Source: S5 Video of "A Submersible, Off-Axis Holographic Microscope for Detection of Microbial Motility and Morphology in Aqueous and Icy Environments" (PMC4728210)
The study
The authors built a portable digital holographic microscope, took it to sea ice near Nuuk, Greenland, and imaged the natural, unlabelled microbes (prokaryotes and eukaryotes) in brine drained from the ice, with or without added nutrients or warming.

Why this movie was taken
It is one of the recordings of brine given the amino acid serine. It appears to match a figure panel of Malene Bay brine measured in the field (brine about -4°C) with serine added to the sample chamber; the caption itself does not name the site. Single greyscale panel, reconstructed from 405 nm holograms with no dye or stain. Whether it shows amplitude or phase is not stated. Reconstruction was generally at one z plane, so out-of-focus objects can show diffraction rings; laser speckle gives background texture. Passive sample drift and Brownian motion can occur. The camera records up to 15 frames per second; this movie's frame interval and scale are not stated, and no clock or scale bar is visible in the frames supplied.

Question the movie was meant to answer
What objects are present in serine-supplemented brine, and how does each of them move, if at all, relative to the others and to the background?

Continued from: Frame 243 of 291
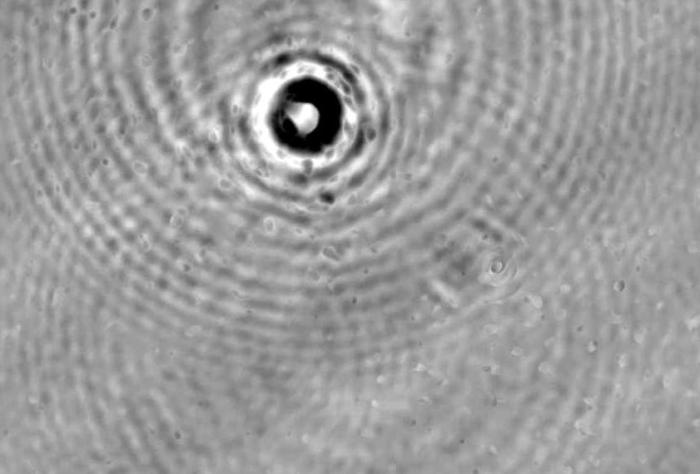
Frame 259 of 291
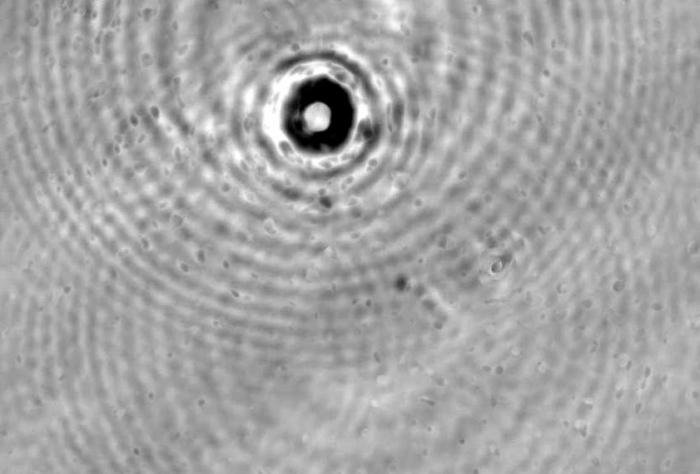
A small dark organism is probably swimming, the first clear track since the earlier swimmer was lost. The blurred body beside the fixed speck, below and right of the large body, sets off, darkens and travels toward the oval by about nine-tenths of the large body's core width. Its path runs right and slightly down, levelling at the end, with a brief slowing midway but no reversal. Continuous thrust from unresolved flagella would explain this, while its sharpening suggests it is rising or sinking into the imaged depth. It could be the lost swimmer, but the gap in the track prevents identification.

The large body creeps right by under a fifth of its core width, and the oval and the spot below the large body stay almost still, so shared drift accounts for little of the path, though local flow remains possible. Many scattered bodies turn dark in place, again a focus shift, and the large body's dark wedge shrinks, consistent with rolling or a depth change. One returning track does not show a serine response.

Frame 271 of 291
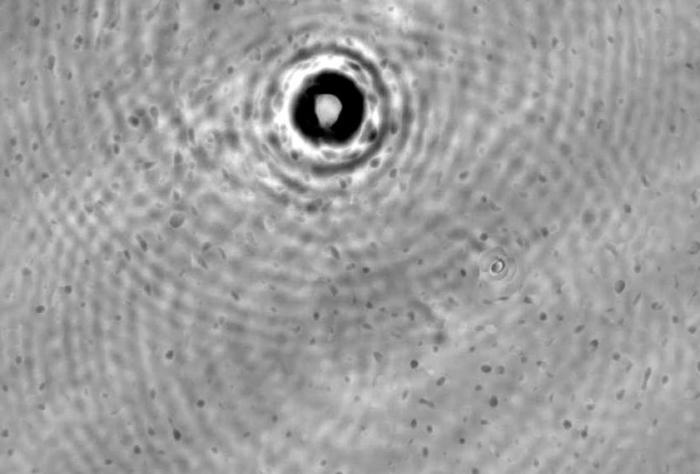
The small dark organism keeps swimming but turns, swinging from its earlier rightward run to a course mainly downward and then diagonally down and right. It covers about nine-tenths of the large body's core width in uneven steps, fastest past the midpoint, then slows and blurs, probably as it leaves the imaged depth. The turn runs in the same rotational sense as the earlier swimmer's long arc. That would fit one organism with a consistent flagellar asymmetry, but it does not prove identity. The oval stays fixed and the large body creeps up and right by only about a sixth of its core width, so shared drift cannot explain this path, although local flow remains possible.

The scattered bodies darken and sharpen across the field without tracks, again favouring fixed objects shifting through focus. The spot below the large body behaves differently: it fades and shows again about a fifth of the core width down and to the left, the way the compact particle has drifted, so it is probably that particle, passive but not fixed. The large body's pale centre broadens and tapers downward, consistent with slow rolling or a depth change. Nothing ties the turn to serine.

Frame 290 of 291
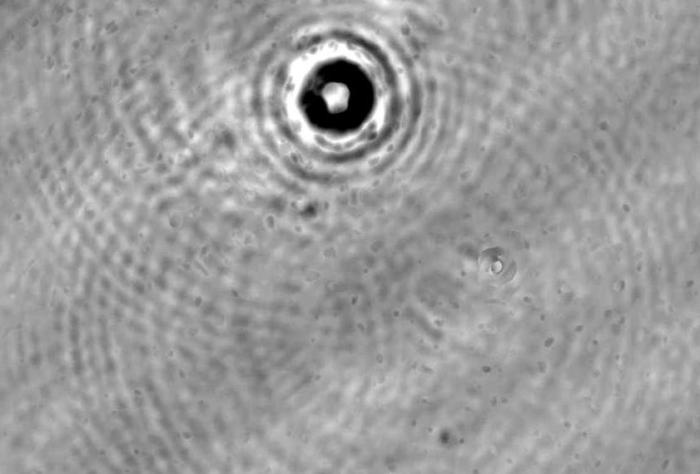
The small dark organism swims on, so its blurring in the last note did not mean it was leaving: it remains visible and travels about 1.3 times the large body's core width, mostly downward. It first veers slightly left, then bends right, at a fairly even pace with no stop or reversal. This counter-turn weakens my suggestion of a consistent flagellar asymmetry; a weaving or helical path, seen in projection, now fits better. Steady thrust from unresolved flagella is the likely cause, although sinking or local flow could add to the descent.

The large body creeps the opposite way, up and right by about a fifth of its core width, while its pale centre becomes squarer, consistent with passive rolling or a depth change. The oval and the darkening spot below the large body hold their places, and the scattered bodies sharpen and then fade in place, as fixed objects passing through focus would. The brine therefore shows one or two probable swimmers among passive or fixed objects, but without a serine-free comparison, their movement cannot be attributed to serine.

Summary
Ice brine keeps a sparse microbial community in cold, viscous liquid. A small cell there travels only while its flagella push, whereas larger bodies drift, rise, sink or stick. From frame 1 to about 167, one small dark organism, probably swimming, passed beneath the large body (71–95) and curved around its far side (95–155), changing speed and heading and slowing at the end. It may have turned downward (171–176), and was then lost among the large body's rings. A similar organism appeared at about 240 and was tracked to 290. The large body crept steadily up and right, about 2.7 of its core widths in all. The haloed oval never moved, and the scattered small bodies switched contrast largely in place.

Comparing distant frames joins up the slow movers. The compact particle drifted down and left by nearly two core widths, passing close to the large body; it is probably the dark body at that body's side (130–190) and the spot below it (232–290), although its track is broken between about 199 and 215. The rod-like streak, a parallel pale streak that later lay beside the oval, and the dark patch between them moved as one pattern, down and left by about two core widths, turning slowly by about 20 degrees. They are probably one out-of-focus body.

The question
The movie answers it largely for movement and poorly for identity. It shows one or two small, probably self-propelled organisms, whose curved, uneven paths differ from every other object (frames 1–167 and 240–290). A large rounded body creeps up and right throughout, while a compact particle and a larger out-of-focus body drift the opposite way (compare 1, 71, 130, 190 and 259). An oval and many small bodies hold their places: spots pale at 38 and 133 lie where dark ones lie at 191–232, so they may be deposits or attached cells. Identity, speed in real units and viability are not shown, and about one frame in seven repeats the one before, so single-frame pauses mean nothing. No matched serine-free recording is available here, so no effect of serine can be judged. In other field work that included this bay, cells swam in untreated sea-ice brine, and warming or L-serine raised the motile fraction (PMC11902266).

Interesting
1. The large body and the two slow drifters move in roughly opposite directions. A buoyant bubble, oil drop or lipid-rich cell might rise while denser cells sink, or flow might differ with depth. I am confident of the opposition, but unsure of its cause. Reconstructing all depths and tilting the chamber would separate buoyancy from flow.

2. The small swimmer made a long same-handed curve through about half a turn (95–155), whereas the later one bent both ways (259–290). Neither made the sharp run-and-reverse turns reported for small microbes in other sea-ice samples (PMC11902266). This could reflect surface circling, helical swimming or a eukaryotic flagellate; confidence is low to moderate, because one projected plane hides depth. Three-dimensional tracking and flagellar staining would test it.

3. The first swimmer passed beneath the large body, curved around it, slowed and was lost beside it (71–176). It might be grazing, attracted to leaked nutrients, or held by the flow its own swimming makes near a surface, which in simulations can trap bacteria around drifting particles (PMC6422982); chance is as likely, and confidence is low. Many tracks around live cells, compared with inert beads, would show whether encounters exceed chance.

